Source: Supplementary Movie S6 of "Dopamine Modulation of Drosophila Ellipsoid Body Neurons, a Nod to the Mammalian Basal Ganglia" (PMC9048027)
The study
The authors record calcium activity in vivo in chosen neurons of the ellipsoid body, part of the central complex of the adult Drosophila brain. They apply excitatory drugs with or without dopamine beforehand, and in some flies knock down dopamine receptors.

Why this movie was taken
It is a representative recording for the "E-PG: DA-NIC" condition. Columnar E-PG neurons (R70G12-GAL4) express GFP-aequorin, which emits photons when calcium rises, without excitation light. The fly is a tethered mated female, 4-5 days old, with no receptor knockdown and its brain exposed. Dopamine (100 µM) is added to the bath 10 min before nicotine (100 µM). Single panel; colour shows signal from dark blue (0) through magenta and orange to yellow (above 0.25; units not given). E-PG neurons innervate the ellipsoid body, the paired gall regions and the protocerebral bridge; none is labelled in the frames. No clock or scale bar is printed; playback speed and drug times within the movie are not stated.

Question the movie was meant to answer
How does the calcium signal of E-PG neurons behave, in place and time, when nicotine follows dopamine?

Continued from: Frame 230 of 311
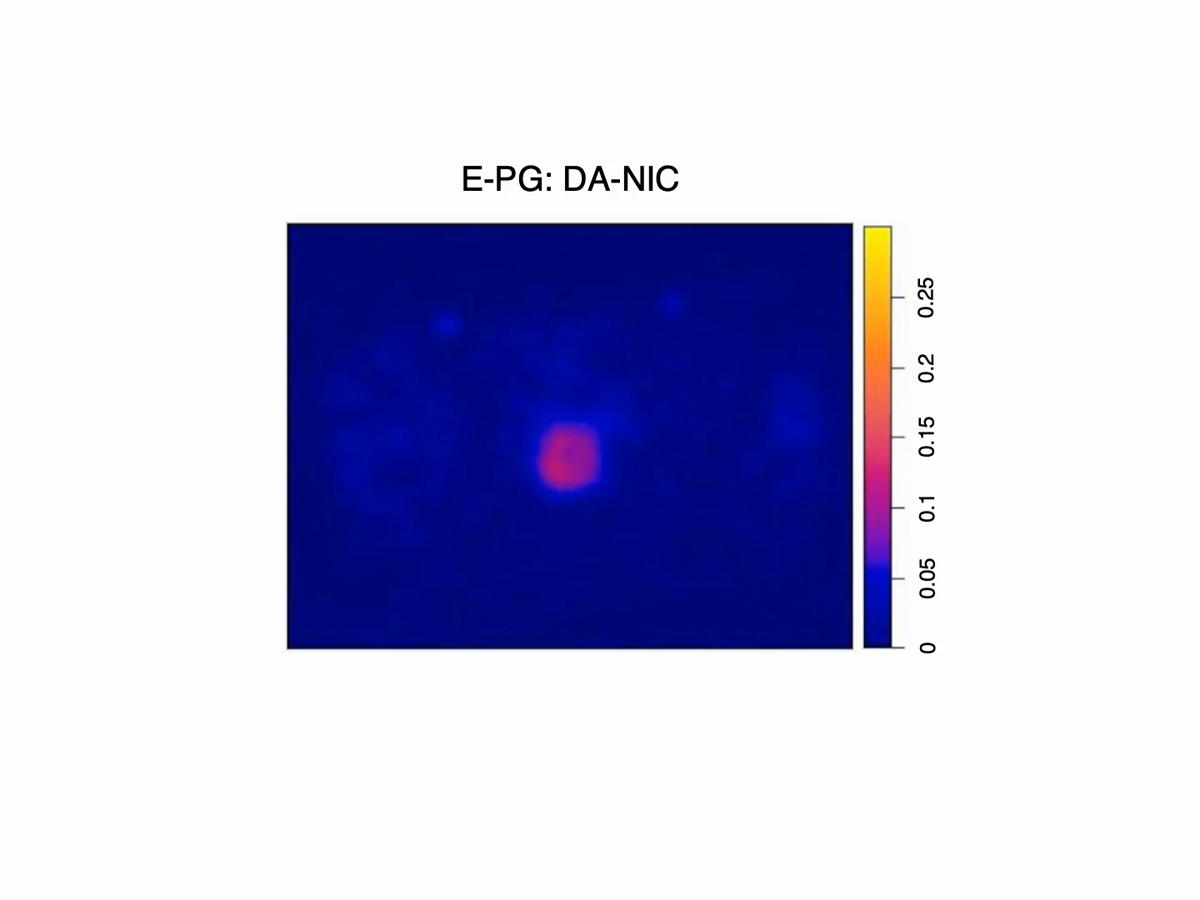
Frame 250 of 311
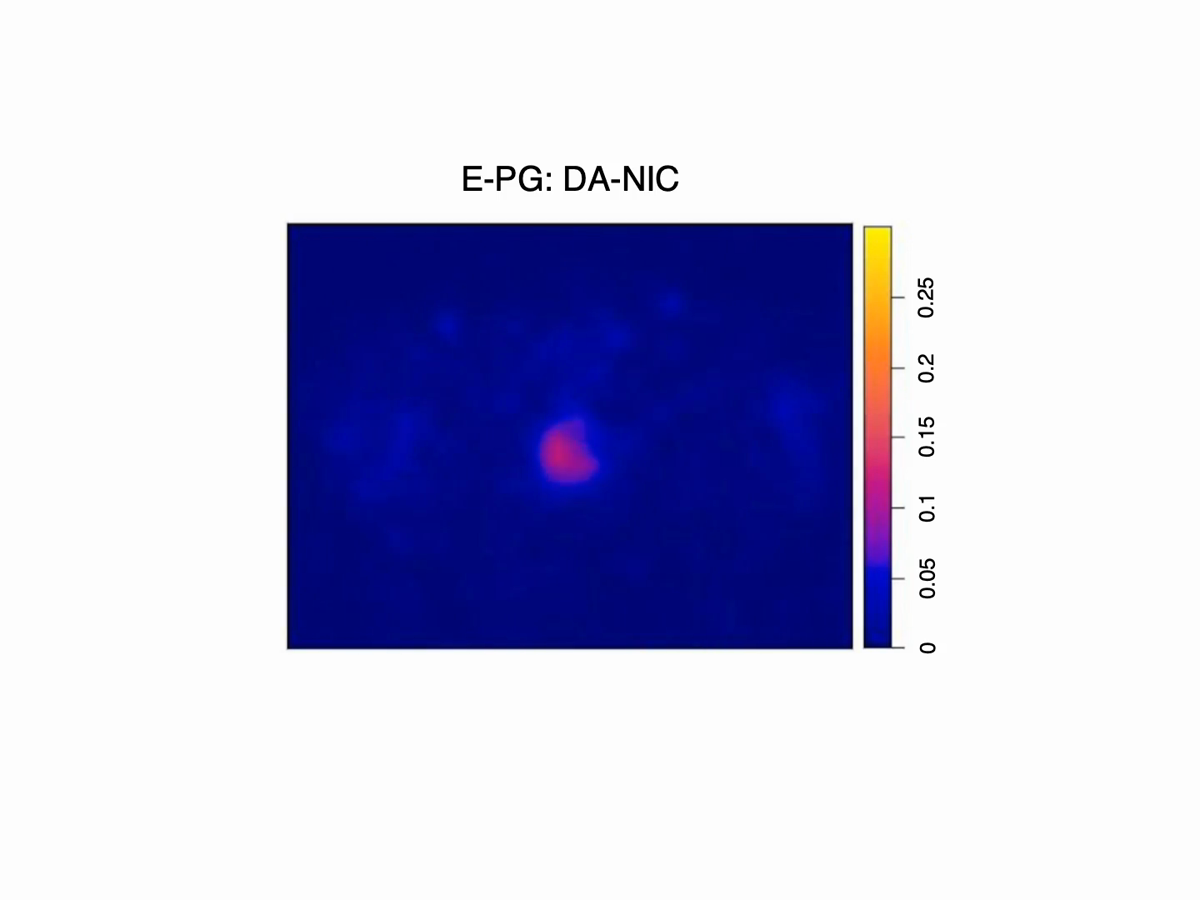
E-PG neurons keep losing calcium activity in the core, but now mainly from its margins. The core first rebounds to about 0.15 on the side facing the former band, then returns to about 0.12 by the next signal map and stays near there while its area shrinks. Probably residual nicotinic or recurrent drive still supports the most active neurites, while extrusion wins in those around them. The display's step near 0.06 may exaggerate this loss.

The quiet notch in the core shifts from the flank away from the band to the flank nearer it. Different ellipsoid-body sectors could be active in turn, as when a heading bump moves, but noise at this low emission could equally produce it. The dim interior I noted at frame 230 fills in and no central hole replaces it, so that hint of a ring does not hold up.

The paired foci beyond the core persist below 0.05, and the band does not recover.

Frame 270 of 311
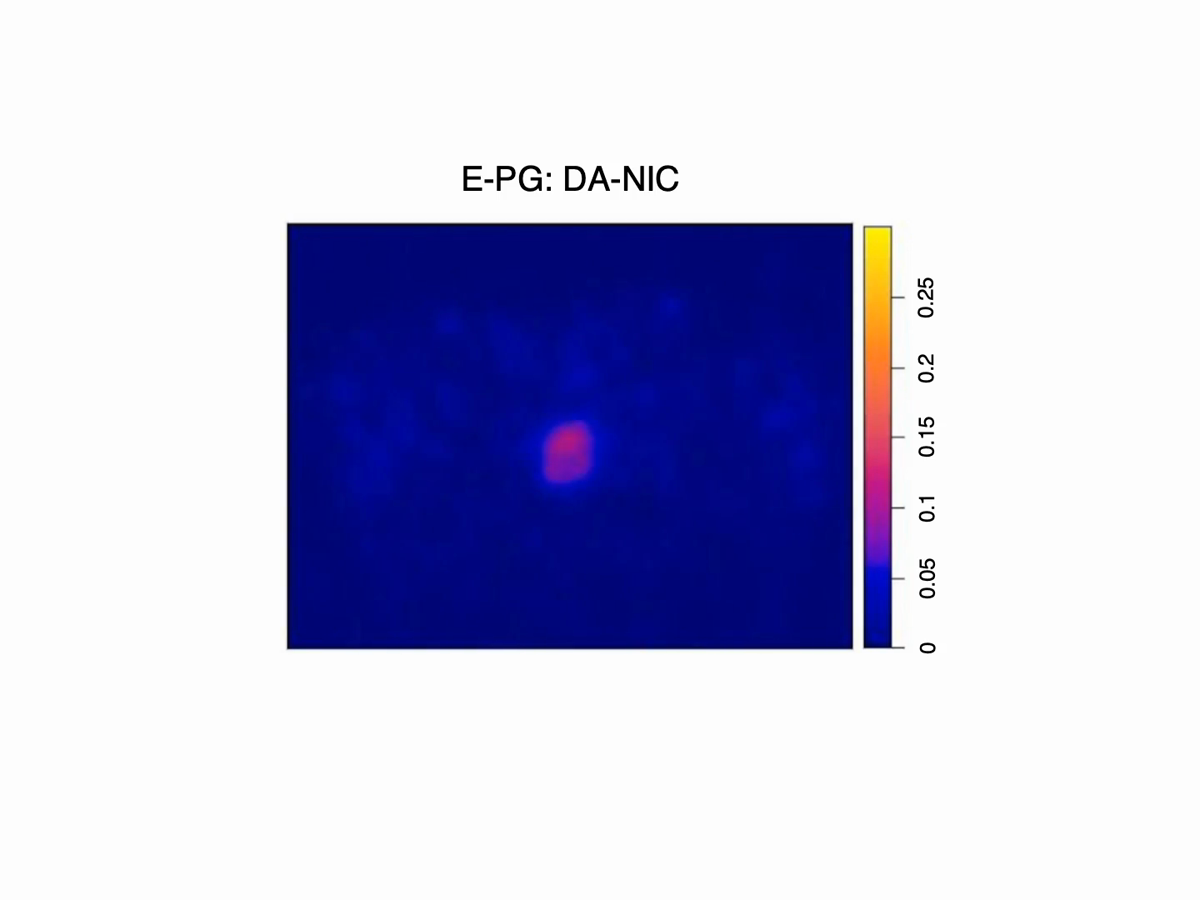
E-PG neurons keep a low, slowly shrinking calcium signal in the core. It stays near 0.11, dips to about 0.09 as the domain narrows, then recovers to about 0.11 without regaining its width. Residual nicotinic or recurrent drive probably still supports calcium entry in the most active neurites, while extrusion has brought those along the flanks below the display's step near 0.06. The partial recovery means that some aequorin remains, though gradual depletion could still contribute to the shrinkage.

The quiet notch I noted at frame 250 fills in by the next signal map, so it gives little support for sectors falling silent in turn. A weak bias lasts longer: in most later maps the core's brightest part faces the former band. Neurites there may receive stronger drive, but the difference is close to photon noise.

The paired foci sink almost into the background and then return only to about 0.02–0.03, and the band stays silent, so no further compartment has been recruited.

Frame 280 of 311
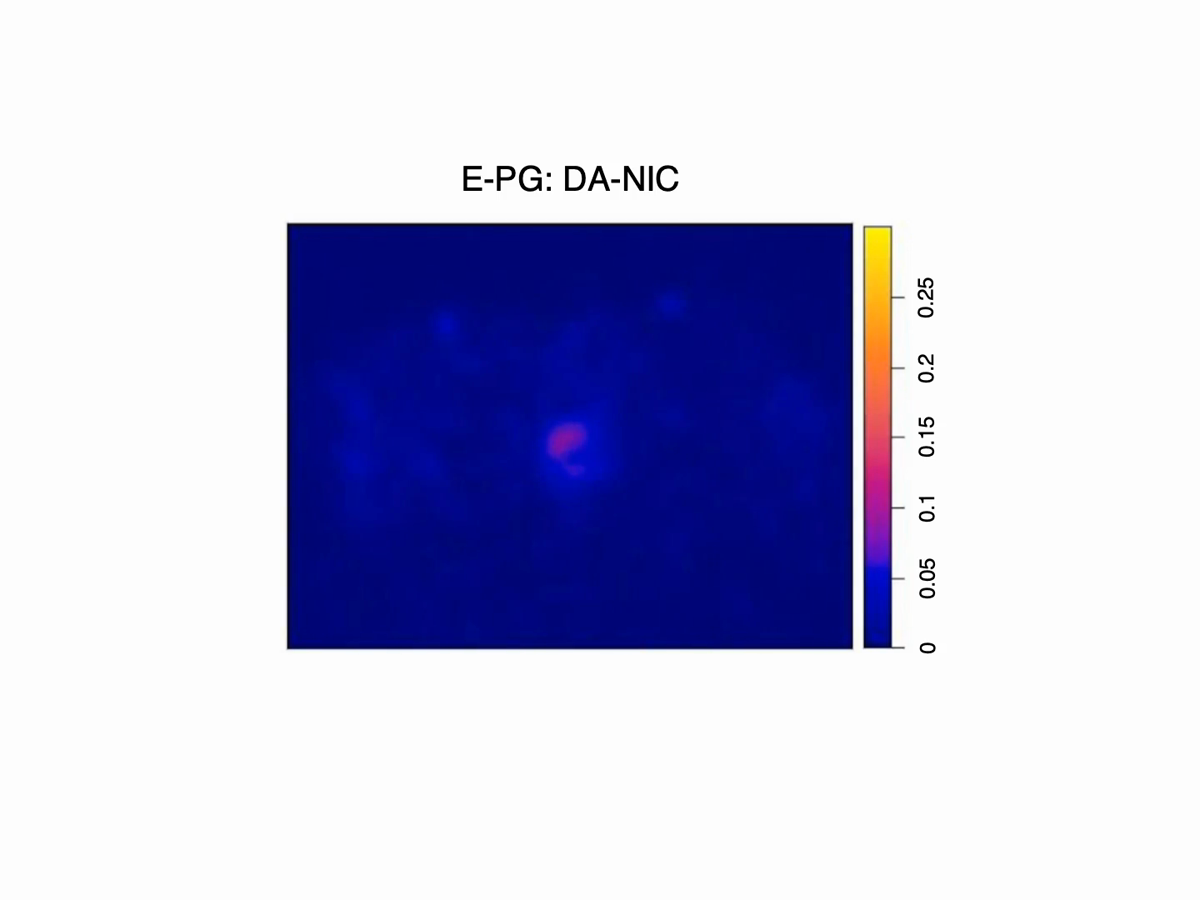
E-PG neurons lose calcium activity in the core faster than the slow shrinkage I described at frame 270. Over two signal maps, the core falls from about 0.11 to just under 0.09, and its area above the display's step near 0.06 drops to between a quarter and two-fifths. Extrusion is probably now outpacing the remaining nicotinic or recurrent drive in most of these neurites, though aequorin depletion after such long emission becomes harder to exclude.

The loss is lopsided. The part facing the former band survives best, so the weak bias I noted there probably reflects stronger local drive or more remaining reporter. The opposite part thins to a curved strand around a notch in one flank. That hook could be an arc of the ellipsoid-body ring, but emission at about 0.05 still fills the notch, so the step may carve this shape from a smooth decline.

The paired foci are back near 0.03, without following the core down, which suggests weak emission of their own.

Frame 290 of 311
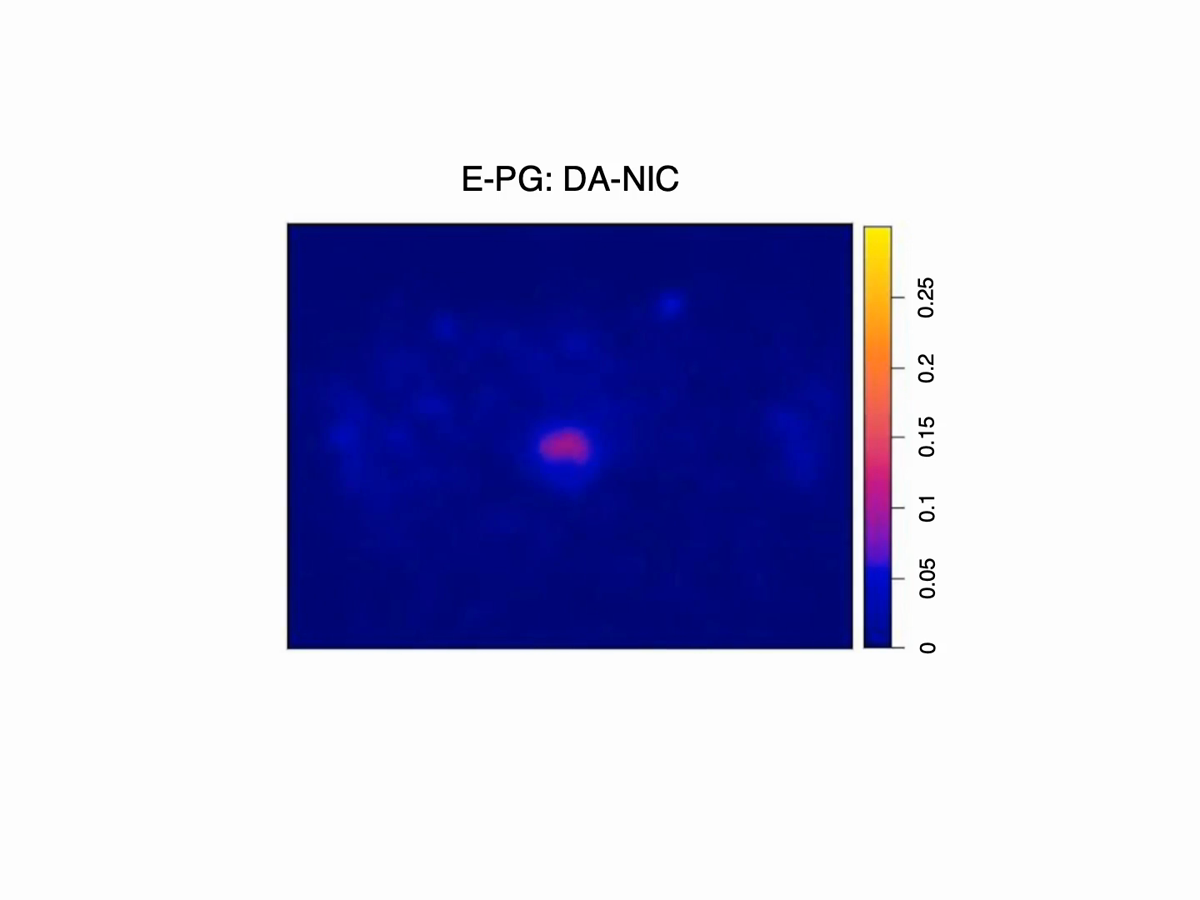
E-PG neurons in the core hold a weak calcium signal rather than losing it faster, as I claimed at frame 280. The core stays near 0.08 as it broadens, narrows to a slanted strip near 0.09, then widens again while holding about 0.09. Because emission recovers slightly in brightness and width, some aequorin remains to report calcium, and residual nicotinic or recurrent drive probably still roughly balances extrusion.

The hook becomes a two-pronged patch, a strip and then a compact bean within a few signal maps, so it was not a stable ellipsoid-body arc. The bias toward the former band also fails to hold. Different neurites could be active in turn, but sparse photons crossing the display's step near 0.06 explain these shapes more simply.

The paired foci persist below 0.05 but vary separately, one reaching about 0.04 as the other weakens, so their emission is not steady. The band stays silent.

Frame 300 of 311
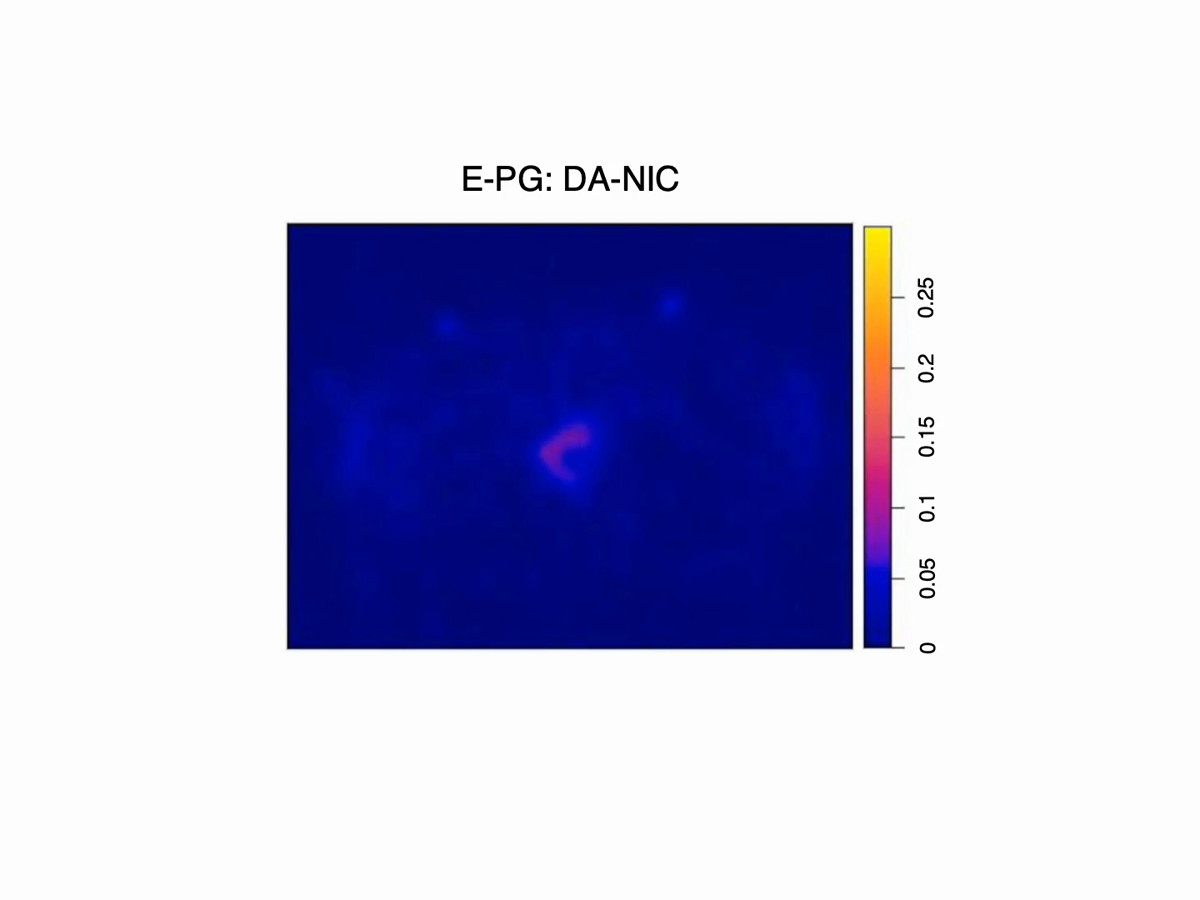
E-PG neurons lose some calcium activity in the core again, so the partial recovery I described at frame 290 lasts only briefly. In a single change of signal map, the core falls from about 0.1 to about 0.08, and the compact bean becomes a thin crescent open on one flank. Extrusion has probably regained a slight lead over residual nicotinic or recurrent drive, with aequorin depletion still possible.

A hook like the one at frame 280 has therefore recurred. That modestly revives an arc of the ellipsoid-body ring with neurites on one flank quieter, but emission near 0.05 still fills the notch, so the display's step could carve the same shape from a weak, nearly continuous domain.

The paired foci persist near 0.03–0.04, now more evenly matched, and the core lies about midway between them. This supports an unpaired midline neuropil such as the ellipsoid body, without excluding the middle of the bridge. The band stays silent.

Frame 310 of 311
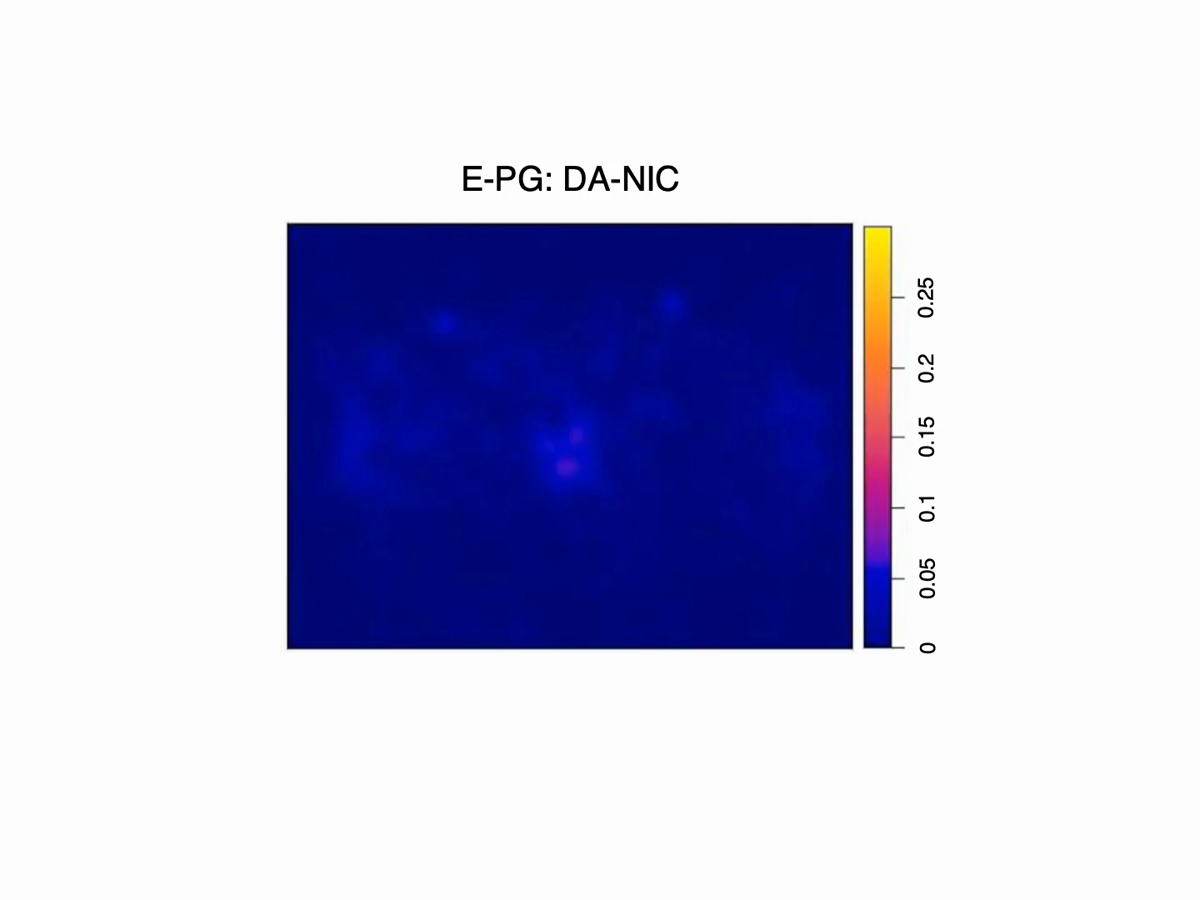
E-PG neurons end the recording with the core's calcium signal close to background. The crescent shrinks to a small bean near 0.07 around its bend, then the bend falls to about 0.05 and two tiny foci, each near 0.06, remain about where the crescent's arms ended. Extrusion has probably brought calcium in most core neurites back toward baseline, with slight entry persisting in a few, although depleted aequorin could hide more.

The active spot moves from bend to arm ends within two changes of signal map, but bend and foci now differ by only about 0.01, which weakens the ellipsoid-body arc I revived at frame 300. Sparse photons crossing the display's step near 0.06 explain these shapes more simply than sectors taking turns.

The paired foci persist near 0.03–0.04 while the core fades, so they probably reflect independent weak emission. Overall, the response spread in staggered waves, then lasted longest in the core. Whether dopamine shaped that course cannot be told from this recording alone.

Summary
E-PG neurons, whose activity in other work tracks the fly's heading, pool calcium signals from many neurites here, reported by GFP-aequorin. Nicotine probably depolarises them through acetylcholine receptors, directly or via cholinergic partners. At frame 1 calcium is already raised on one side of the later core. By frames 16–40 emission spreads and concentrates off scale in a central core, with one flanking focus. From frame 46 a flanking focus on the opposite side and an outer domain join, and the off-scale and active areas peak at frames 51–55. From frames 56 to 90 emission falls, probably through desensitisation and calcium extrusion. At frames 110–152 a separate band stays between about 0.12 and 0.15, a late outer domain on the other side peaks briefly at frames 116–120, and the core rebounds from about 0.13 to 0.17. The band falls steeply by frame 171 and is gone by about frame 230. The core then fades, unevenly, from about 0.15 to two specks near 0.06 at frame 310. Aequorin depletion may contribute to the late fall.

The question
Under dopamine then nicotine, E-PG calcium rises strongly but not uniformly: compartments join in staggered waves (frames 1–55), the core is off scale until frame 75, and it declines with local rebounds (frames 110–140). The active area contracts to core and band (frame 152), then to the core alone (frames 210–250), and nearly vanishes (frame 310). That pattern in place and time is clear for this fly.

The study's nicotine-only E-PG recording, shown on the same scale, has a similar layout: a bright core, a flanking focus that also joins late, and weaker lateral spots. Its off-scale area reaches only about half as much, its active area about 40 per cent, and no broad outer domain forms. Its core stays off scale longer, to frame 95, but drops below about 0.065 by frame 171, against about frame 305 here. After dopamine the response is thus wider and has a longer low tail. This fits dopamine strengthening or prolonging it, but it is a comparison of single recordings whose time scale and integration time are not stated, so fly-to-fly differences cannot be excluded and no receptor is identified. Duration in seconds, start relative to nicotine and the identity of each compartment are not shown.

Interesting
First, the two sides are recruited out of step: flanking foci off scale at frames 16–35 on one side and 46–65 on the other, outer domains peaking at about 51–55 and 116–120. The asynchrony is fairly certain, its cause is not; it could be circuit spread, uneven drug access or delayed local release. In mushroom bodies, nicotine also gives a delayed calcium rise that moves through the lobes in sequence, resists tetrodotoxin and depends on thapsigargin-sensitive stores (PMC1803028). A tracer dye with nicotine, tetrodotoxin and thapsigargin would help separate these explanations.

Second, core and band behave independently: the band ends higher while the core falls (frames 110–130), then quiets while the core persists (171–210). If they are ellipsoid body and bridge, the same neurons may regulate dendritic and axonal calcium separately. I am moderately sure of the independence, not of the anatomy. The two compact foci, almost equally spaced either side of the core, are good gall candidates. Yet the study's R2 ring-neuron recordings show a clear ring with a dark centre, which this core never does. Registering the GFP image and discharging remaining aequorin at the end would test both identity and depletion.

Third, two faint foci, roughly symmetric about the core, recur below 0.05 (frames 230–310), at times sinking almost to background, as the core fades. They may be lateral bridge neuropil or cell-body clusters with baseline calcium. Confidence is low; pre-drug recordings and GFP anatomy would test this.

